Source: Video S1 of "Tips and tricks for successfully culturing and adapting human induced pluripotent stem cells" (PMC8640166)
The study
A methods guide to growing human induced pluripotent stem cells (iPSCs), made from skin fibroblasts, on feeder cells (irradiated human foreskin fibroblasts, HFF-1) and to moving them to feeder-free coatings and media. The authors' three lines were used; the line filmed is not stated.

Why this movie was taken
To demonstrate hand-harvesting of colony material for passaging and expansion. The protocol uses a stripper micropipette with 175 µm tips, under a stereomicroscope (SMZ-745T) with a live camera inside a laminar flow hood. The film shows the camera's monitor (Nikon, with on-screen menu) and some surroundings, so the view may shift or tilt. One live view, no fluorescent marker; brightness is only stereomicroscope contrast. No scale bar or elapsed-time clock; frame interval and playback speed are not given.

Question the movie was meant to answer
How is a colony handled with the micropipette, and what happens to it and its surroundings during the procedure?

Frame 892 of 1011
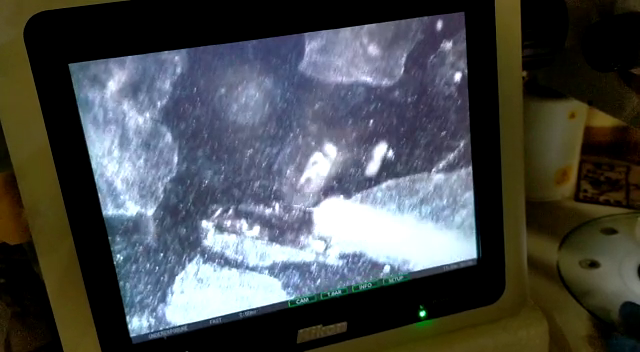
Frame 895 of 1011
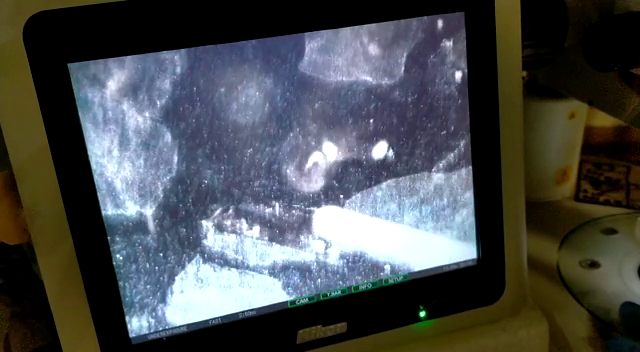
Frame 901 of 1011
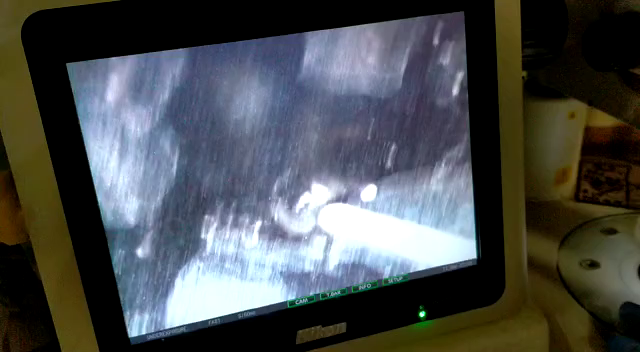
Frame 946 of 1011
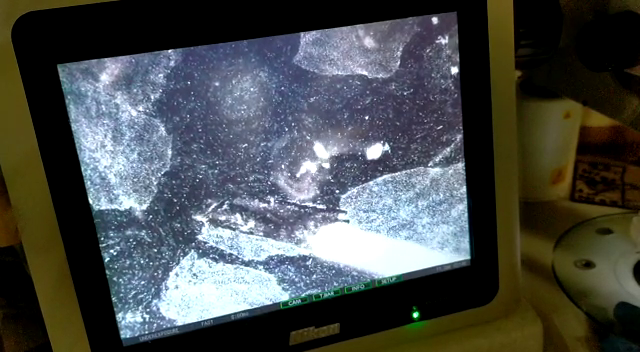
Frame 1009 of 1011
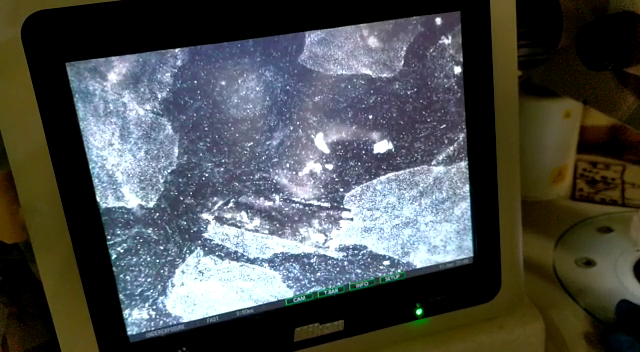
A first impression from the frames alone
A faint translucent arch appears to link the released pieces. Seen: a pale, hazy band arches between the left lump and the oval body, hinted at from 895 and clearest at 946-1009. The two ends keep nearly the same spacing while they swing together in the sloshing medium. The notes credit the shared motion to the medium alone. Inference: a viscoelastic strand may tether the clumps, drawn out along the tip's path as it retracted. It could be matrix, feeder layer, thinned epithelium or DNA from torn cells. Established: DNA from lysed cells can make dissociated cultures stringy and sticky. If so, the harvest carries non-iPSC material that glues clumps together. A surface ridge between floating bodies, or a refractive halo, could look alike.

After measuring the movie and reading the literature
Pale trail lies between released stem-cell clumps
In one release in one film, the pipette laid down a pale trail between the stem-cell clumps it let go, and the trail drifted with them, but the film cannot show what it is made of or whether it ties them together.

Neither the make-up of the pale arch nor any pull between the pieces can be tested in this film. What can be tested is whether the arch exists, where it came from and how it moves, in one release in one movie.

Hand-picking breaks a stem-cell colony into pieces. Here, as the tip empties onto open feeder ground, pale haze comes out first (frames 811-823) and curls up; bright lumps follow, and as the tip draws back a pale neck stretches from the left lump to it (863-877), with a compact oval piece uncovered at about 883-885. The arch noticed from 895 is what remains of that neck.

The arch is real. It stands clear of both flanks in 43 of 47 frames where both ends are resolved, and the same test beyond the oval succeeds in 0 of 47. The ground it later covers is dark while the pieces are elsewhere, and the band shifts with the pieces while the feeder ground stays put. A reflection or a mark on the dish would not do that. It is not measurable at 893, 905, 907 or 921, and the 905-907 gap falls at the pieces' farthest excursion in blurred images, so an unbroken bridge is not shown.

Whether it ties the pieces is doubtful. In 7 resolved frames from 905 to 935 the ends stay 50.7-51.2 px apart while moving 39 px. That fits a link, but also two neighbours in one flow: an unconnected lump swings in phase, at about a fifth of the amplitude. Later the ends part by 20%, to 61.4 px. A stretched thread should straighten and thin; instead the arch bows from about 6 to 12 px and grows slightly brighter. A passive, still-spreading trail fits better than a taut tether. A definite edge and persistence lean only weakly towards a cohesive film over a plume (inference).

Torn thin cell sheet, feeder or matrix remnant, debris and DNA would all look pale. Sticky sheets lifting from hES cultures, DNA-dependent clumping and feeder carry-over are known separately; none is tested here.

Video S2 offers no comparable release. The source paper's searched text and all five of its images do not show such a trail. This is an unreported but unsurprising case of known stickiness. A DNA dye, fibroblast and matrix stains and a DNase comparison would identify the material; pulling one piece with a clean tip would test the link.

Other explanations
1. Loose plume of cells, debris or used medium, with pieces carried independently in the same flow (about 0.4). For: an unlinked lump swings in phase; the ends later part while the band bows more, opposite to a thread pulled straight; no band at 905-907. Against: definite edge and persistence to the end; constant spacing at 905-935, which however neighbours at one depth would also show.
2. Load-bearing viscoelastic tether, the reader's idea (about 0.25). For: spacing constant to 0.17 px (SD, 7 frames) over 39 px of travel; drawn continuously from the tip. Against: as in 1; spacing grows 20% later; no recoil seen.
3. Extracellular DNA specifically (about 0.15; overlaps with 1 and 2). Untested.
4. Reflection, halo or compression artefact (under 0.03). Against; control beyond the oval 0 of 47.
5. Smear on the feeder ground (under 0.03). Against: that ground is dark at 905-925.
6. Surface ridge or meniscus between floating pieces (about 0.05). Against: the neck is already present at the tip in the medium. Depth is unknown, so not fully excluded.

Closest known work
Nearest: PMC3152239 (opened in part), an hES protocol: differentiated areas often lift as a 'sticky' sheet, and care is needed not to scrape up feeders. Same: coherent sticky material in manual picking. Left as new: only a filmed pale trail between pieces expelled from a pipette, one event.
PMC1971483 (opened in part): protease-treated rat tumour cells clump and DNase I disperses them. Same: DNA can hold cells together. Differs: no picked colonies.
PMC8828260 (opened in part): feeder residues in harvested hPSC samples by sequencing. Same: carry-over. Differs: mouse feeders, no visible strand.
PMC7407206 (opened in part): DNA is very viscous; DNase lowers mucus viscosity. General support only.
PMC8640166 (source): not reported. Seven searches listed no paper describing this trail; that is a limited search.

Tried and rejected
Reflection or halo: rejected. Ground feature: rejected. Shared swinging as proof of a tether: rejected, since an unlinked lump swings in phase. Taut or stretching thread: not supported, as bow and brightness both increase while the ends part. Merged-lump centroids gave false spacing jumps (50.8 against 56-57 px), so only resolved frames were used. Dish template A failed when covered by the tip; template B was used. The automatic far-left track jumped between objects and was discarded. Within 905-935 spacing correlates with swing position at r = 0.56 over only 7 frames and a 0.17 px spread, too small to interpret.

